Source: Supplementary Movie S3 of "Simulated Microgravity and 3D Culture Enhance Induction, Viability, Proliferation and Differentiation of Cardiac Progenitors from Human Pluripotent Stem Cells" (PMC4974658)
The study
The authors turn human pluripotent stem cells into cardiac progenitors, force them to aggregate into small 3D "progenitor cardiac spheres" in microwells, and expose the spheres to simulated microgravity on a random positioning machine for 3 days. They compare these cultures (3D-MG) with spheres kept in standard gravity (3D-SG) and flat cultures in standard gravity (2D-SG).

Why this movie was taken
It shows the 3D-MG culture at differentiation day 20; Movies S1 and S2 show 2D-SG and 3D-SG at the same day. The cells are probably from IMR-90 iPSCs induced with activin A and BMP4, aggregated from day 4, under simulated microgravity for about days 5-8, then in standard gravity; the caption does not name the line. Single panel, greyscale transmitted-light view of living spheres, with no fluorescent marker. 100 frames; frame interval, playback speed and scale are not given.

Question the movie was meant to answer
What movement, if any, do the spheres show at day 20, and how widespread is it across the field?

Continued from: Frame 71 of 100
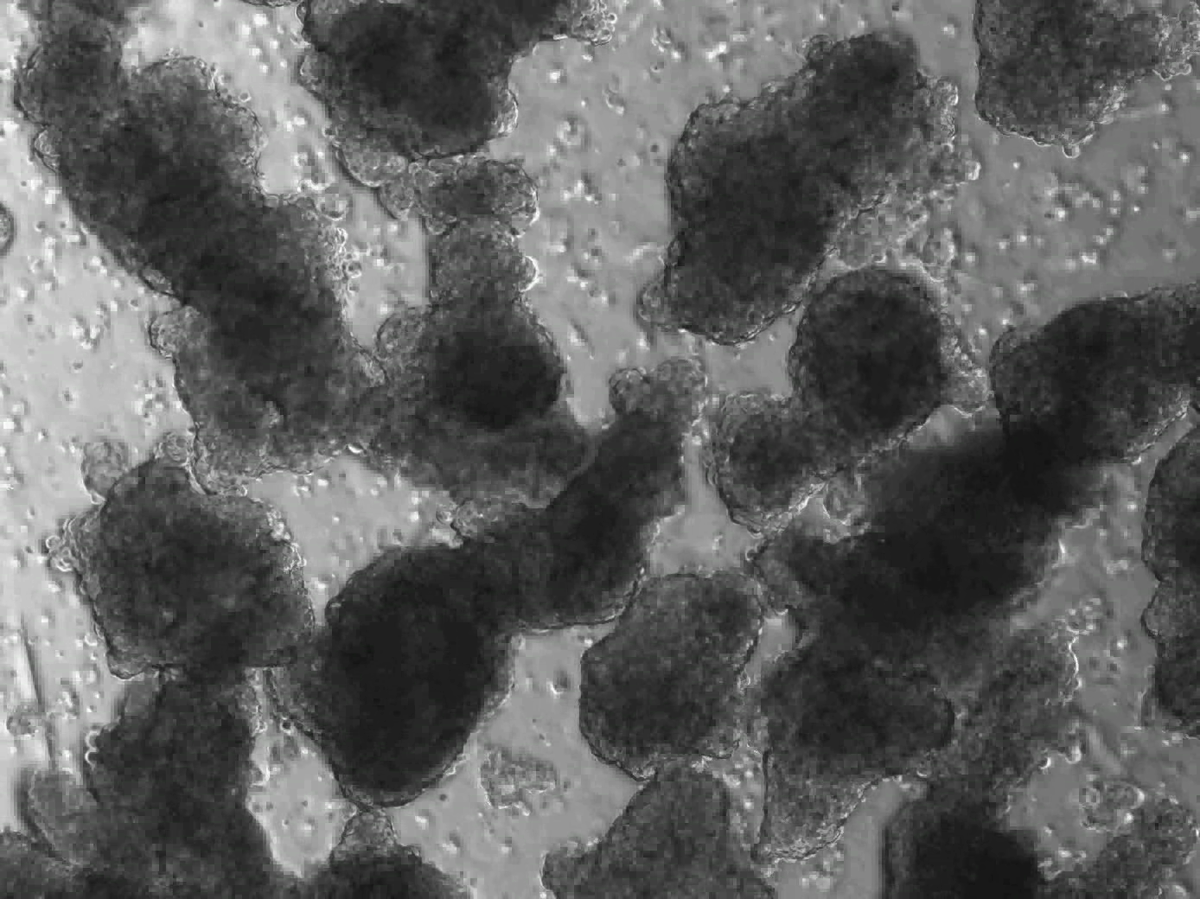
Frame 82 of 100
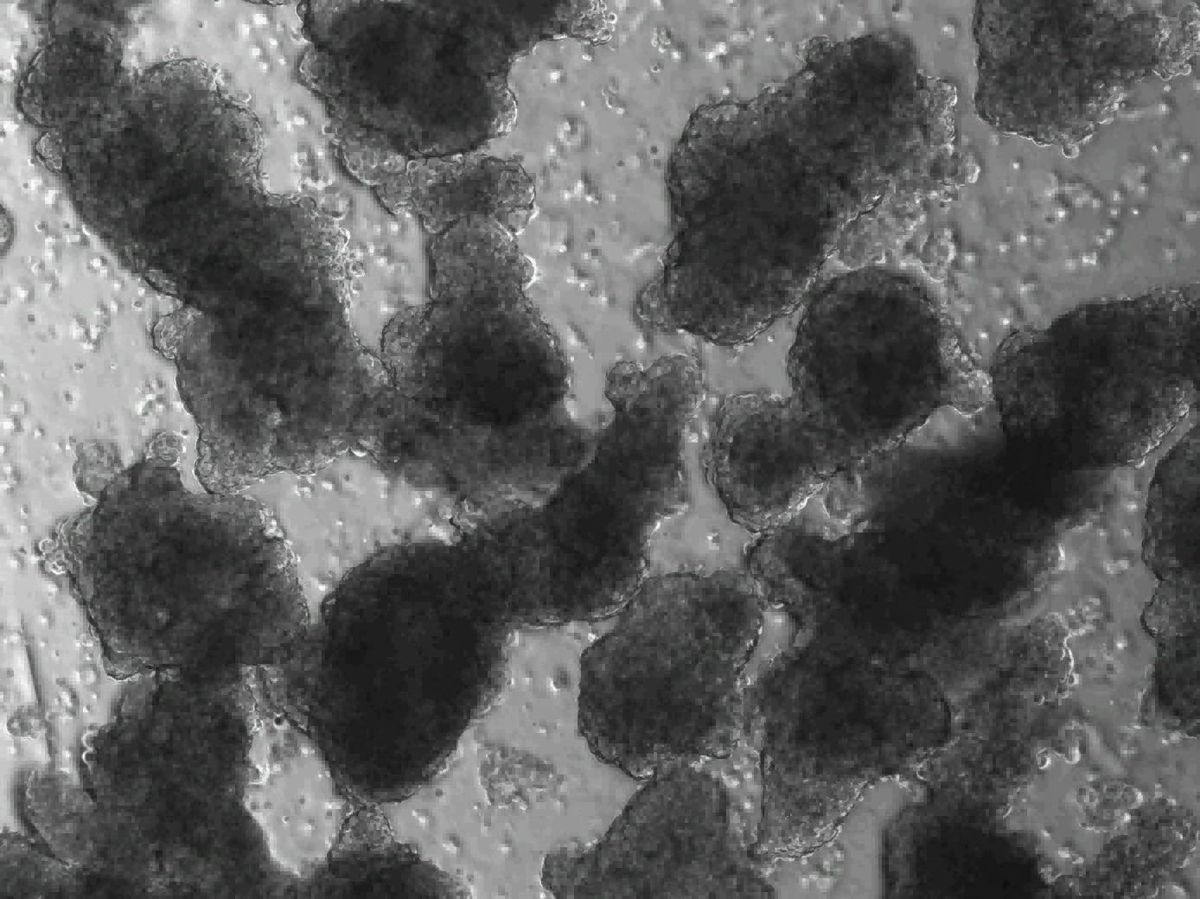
The lower-left sphere spends this interval between beats, and its neighbours move around it. The upper-right aggregate shifts at about frames 72 to 74 and again from frame 80, tissue at the right edge at frames 75 to 77, about 27 frames after its last movement, and the sphere at lower centre at frames 76 to 77. Each repeats an earlier movement on its own spacing. The upper-left chain does not contract: a beat was due near frame 79 on its 11- to 12-frame rhythm, and none is visible, so its pacemaker has paused or its excitation has failed to spread.

At frame 82 two tissues contract together. The large dark aggregate and its neck shift toward the lower-left sphere, more strongly than in their beats at frames 15, 35 and 58, and the sphere is pushed outward so that the slit facing the chain widens; it does not round up. At the same frame the fused tissue at lower right contracts a fifth time, about 21 frames after its last beat. These two have fired well apart before, so their coincidence here is probably chance rather than coupling. If its rhythm holds, the lower-left sphere's fifth beat is due near frame 86.

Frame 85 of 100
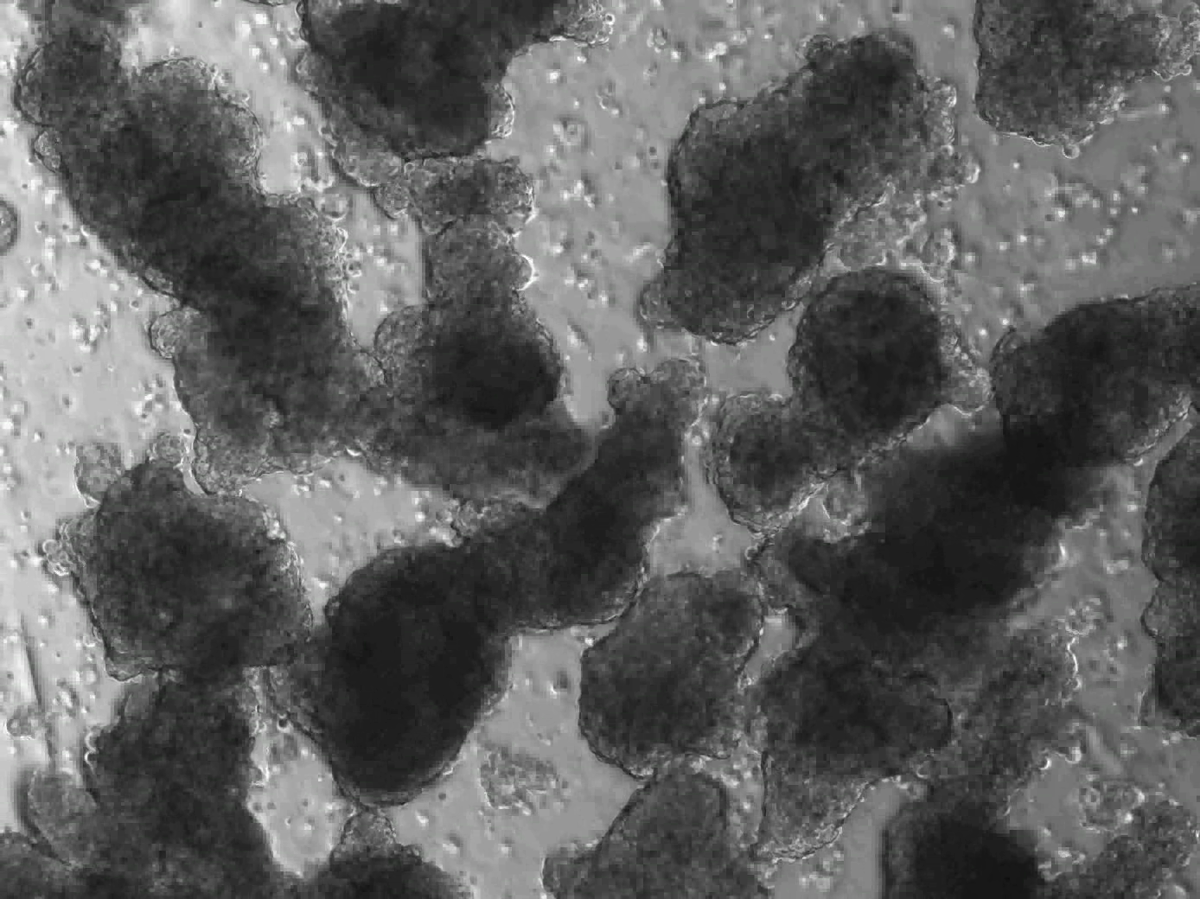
The large dark aggregate and its neck reach the peak of their fourth beat at frame 83 and have relaxed by frame 85. They come about 25 frames after their last peak, so their rhythm is slowing or irregular: the intervals so far are about 20, 23 and 25 frames. At the peak the lower-left sphere is pushed outward, its upper clusters by more than 3% of its width, and it follows the dark aggregate back. It does not round up, so its own fifth beat, predicted near frame 86, has not yet begun. This shows force passing between two joined tissues without one triggering the other's contraction.

The fused tissue at lower right also peaks at frame 83 and is largely relaxed by frame 85. At frame 84 the topmost aggregate shifts, carrying the bridge and dark sphere below it, so the dark sphere's movement toward the chain is probably a pull from that side. The chain's own shape hardly changes, and its missed beat has not been made up.

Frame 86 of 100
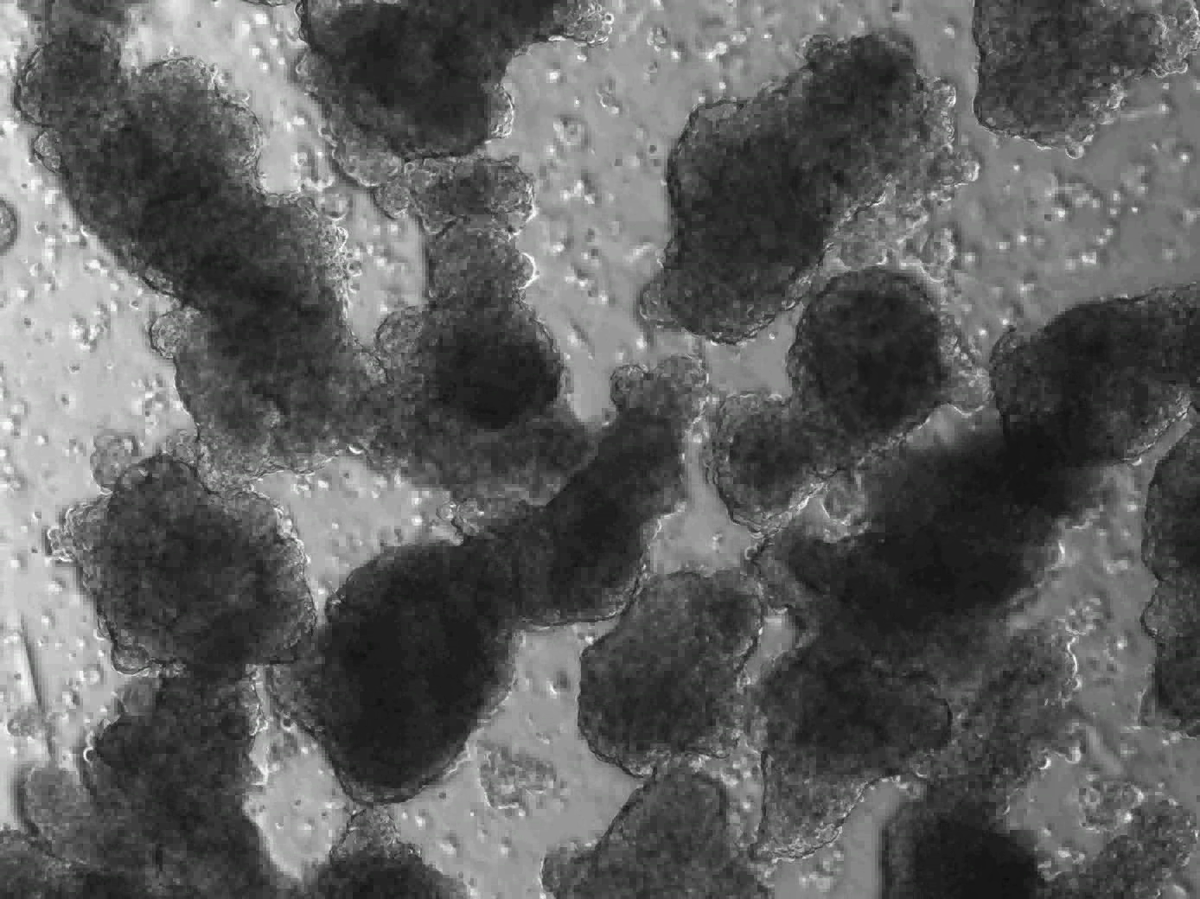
The lower-left sphere contracts for a fifth time, exactly when its rhythm predicted. Within this single frame its cells pull the angular outline rounder: the lower corner draws in, the flank clusters move inward, and the body lifts toward the upper-left chain, closing the slit between them. Loose bodies on the dish do not move with it.

Beats at frames 6, 26, 46, 66 and 86 now make four nearly equal intervals, strong support for one stable pacemaker repeatedly exciting coupled cardiomyocytes. The large dark aggregate had only just relaxed from its own beat, which pushed the sphere the other way three frames earlier, yet the sphere fired on time. Its pacemaker was therefore not visibly reset by that stretch.

The tissue attached below the sphere is stretched by about 2%, and the dark aggregate and neck are displaced; both most simply follow the sphere passively. The fused tissue at lower right has already returned to rest after its beat at frame 83, so it is not part of this event.

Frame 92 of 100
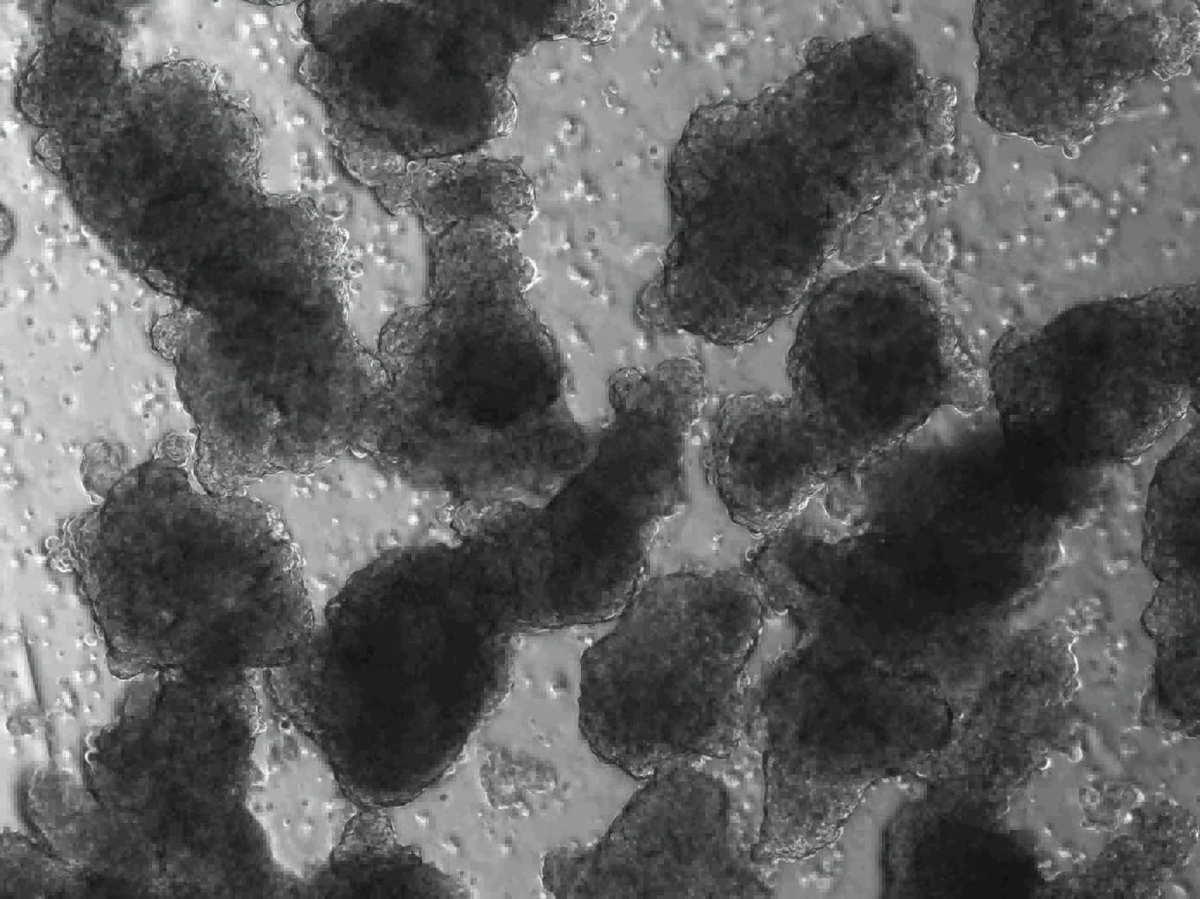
The lower-left sphere relaxes from its fifth beat and returns to rest. It is most rounded at frame 87, has recovered about a third of its movement by frame 88 and two-thirds by frame 89: its lower corner spreads back toward the large dark aggregate, its upper and flank cell clusters move outward, and one re-emerges in the slit beside the upper-left chain. The last part of the return is slower, and the sphere is nearly at its angular resting outline by frame 92.

The return again begins two frames after rounding, so timing and direction repeat within the frame spacing in all five beats. Such reproducible cycles fit cardiomyocytes that clear calcium in much the same way each time, with stretched contacts restoring the same resting form. They also argue against lasting deformation or fatigue over these beats.

The upper-left chain's lower edge is pushed briefly at frame 87 where the sphere touches it, but its upper flank does not bulge as in its own beats. The upper-right aggregate makes another small movement at frames 90 to 92, still on its nine-frame spacing.

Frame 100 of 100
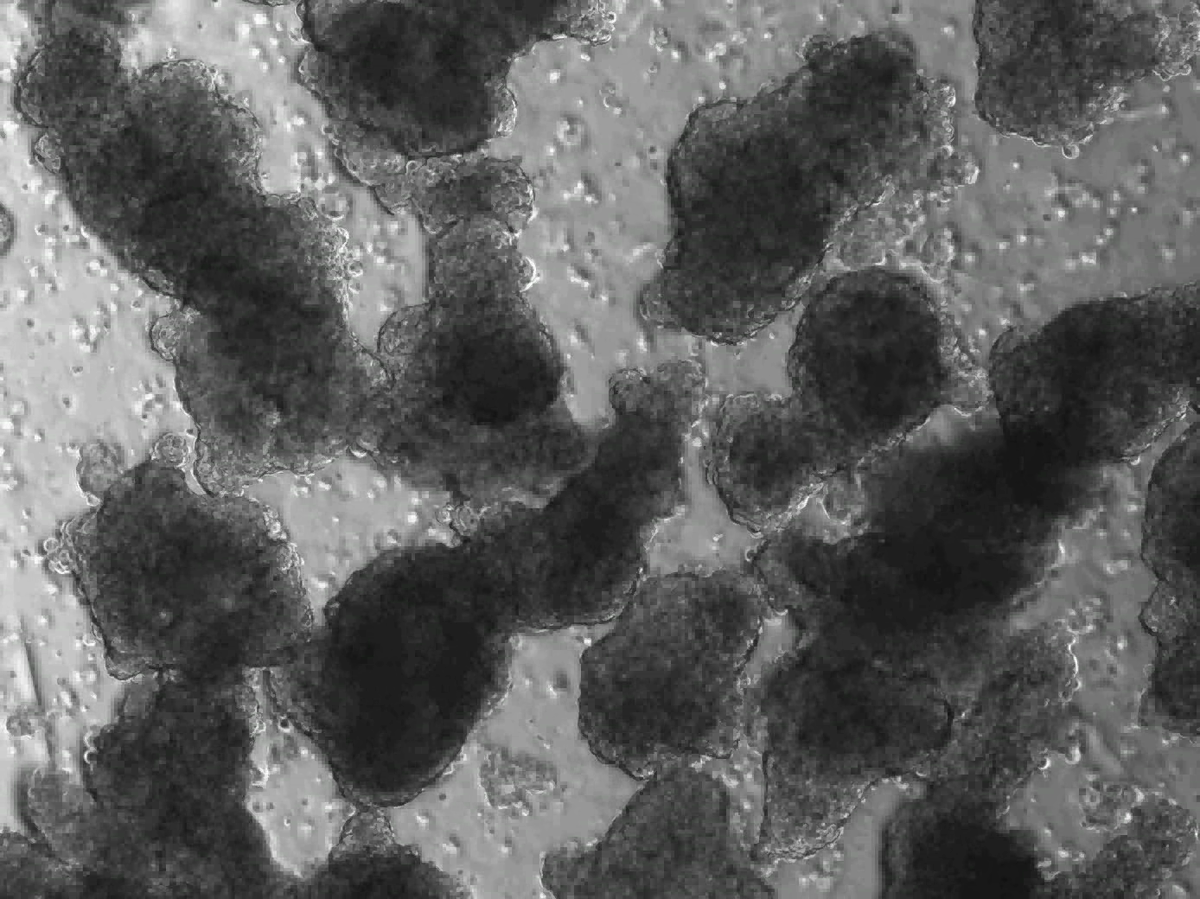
The lower-left sphere stays at rest to the end of the movie, keeping its angular outline with no rounding. This is the expected pause after its fifth beat. On its roughly 20-frame rhythm a sixth would fall near frame 106, beyond the recording, so the silence does not suggest its pacemaker has stopped. Meanwhile the topmost aggregate shifts at about frames 95 to 98 and the sphere at lower centre at frames 96 to 98, again without the lower-left sphere. The upper-left chain stays quiet: after five contractions between frames 22 and 68 it has made none for some 30 frames. That looks like intermittent firing or failing conduction rather than a steady rhythm.

Overall, this movie shows beating spread across much of the field, on several clocks. The lower-left sphere, the large dark aggregate with its neck, the upper-left chain, the fused lower-right tissue and the upper-right aggregate each repeat their own movement with different timing, and smaller movements recur elsewhere. Coupled, spontaneously active cardiomyocytes in many aggregates, not joined into one electrical unit, are the likeliest cause. Any effect of microgravity would have to come from comparison with the standard-gravity cultures.

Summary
These cardiac spheres behave like spontaneously active heart tissue with many separate pacemakers. In stem-cell-derived cardiomyocytes generally, pacemaker depolarisation triggers calcium release, myosin shortens the sarcomeres, and gap and adhesive junctions let an aggregate act as one unit. The lower-left sphere moves most and most regularly: it rounds up within a frame at 6, 26, 46, 66 and 86, swinging its edge cell clusters by about 8% of its width. Each return begins two frames later, is mostly done by the third, and has a slower tail. Other tissues beat by smaller amounts on other clocks. The fused lower-right tissue contracts from frames 5, 23, 42, 61 and 82. The large dark aggregate and its neck peak near 15, 35, 58 and 83. The upper-left chain contracts near 23, 35, 46, 57 and 68, then stays quiet. The upper-right aggregate shifts about every nine frames. The lower-centre sphere, the topmost aggregate and tissue at the right edge also shift repeatedly, and the round sphere moves early and then stops. The tissue keeps its overall architecture, so the movement is reversible. Voltage, calcium and cell identity are not seen.

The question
The spheres move, and the movement is widespread. At least five aggregates or fused groups repeat their own beat-like movement with different timing, and nearly all the tissue in view is displaced at some point, some of it by passive pulling. Loose bodies largely stay in place, ruling out a shift of the whole view. The beating is not synchronous: the lower-right tissue leads the lower-left sphere by about one, three, four, five and four frames, which a fixed conduction delay would not give, and the dark aggregate fires between the sphere's beats. How much of the smallest movement is active contraction remains uncertain. In the paper's one 3D standard-gravity movie at the same day, the same measurement found about half the tissue moving, against nearly all here. One field of each, with unknown frame intervals, cannot show a microgravity effect, and no beat rate can be given.

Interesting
First, aggregates that touch keep different rhythms. Cardiomyocytes in direct contact usually synchronise within dozens of minutes, and separate cardiac spheroids can synchronise through mechanical coupling under compression (PMC8313529). Here the dark aggregate visibly pushes the lower-left sphere at frames 15, 35, 58 and 83, yet the sphere fires on time. I am fairly sure of the separate timing; poor gap-junction coupling, non-muscle cells at the junction or recent contact are guesses. Calcium or voltage imaging with connexin-43 staining of the bridges would separate these.

Second, the upper-left chain contracts five times at intervals of 11 to 12 frames and then stops, although the tissue around it keeps beating. The pause is clear; whether the pacemaker stopped or conduction failed is not. A longer recording with optical mapping and electrical pacing would tell.

Third, beat size varies widely, from about 8% of the width at the lower-left sphere's edge to one or two percent in others. Fewer cardiomyocytes, greater thickness or tighter anchorage could explain it, and these are guesses. Troponin staining of the same aggregates after recording would test the first.

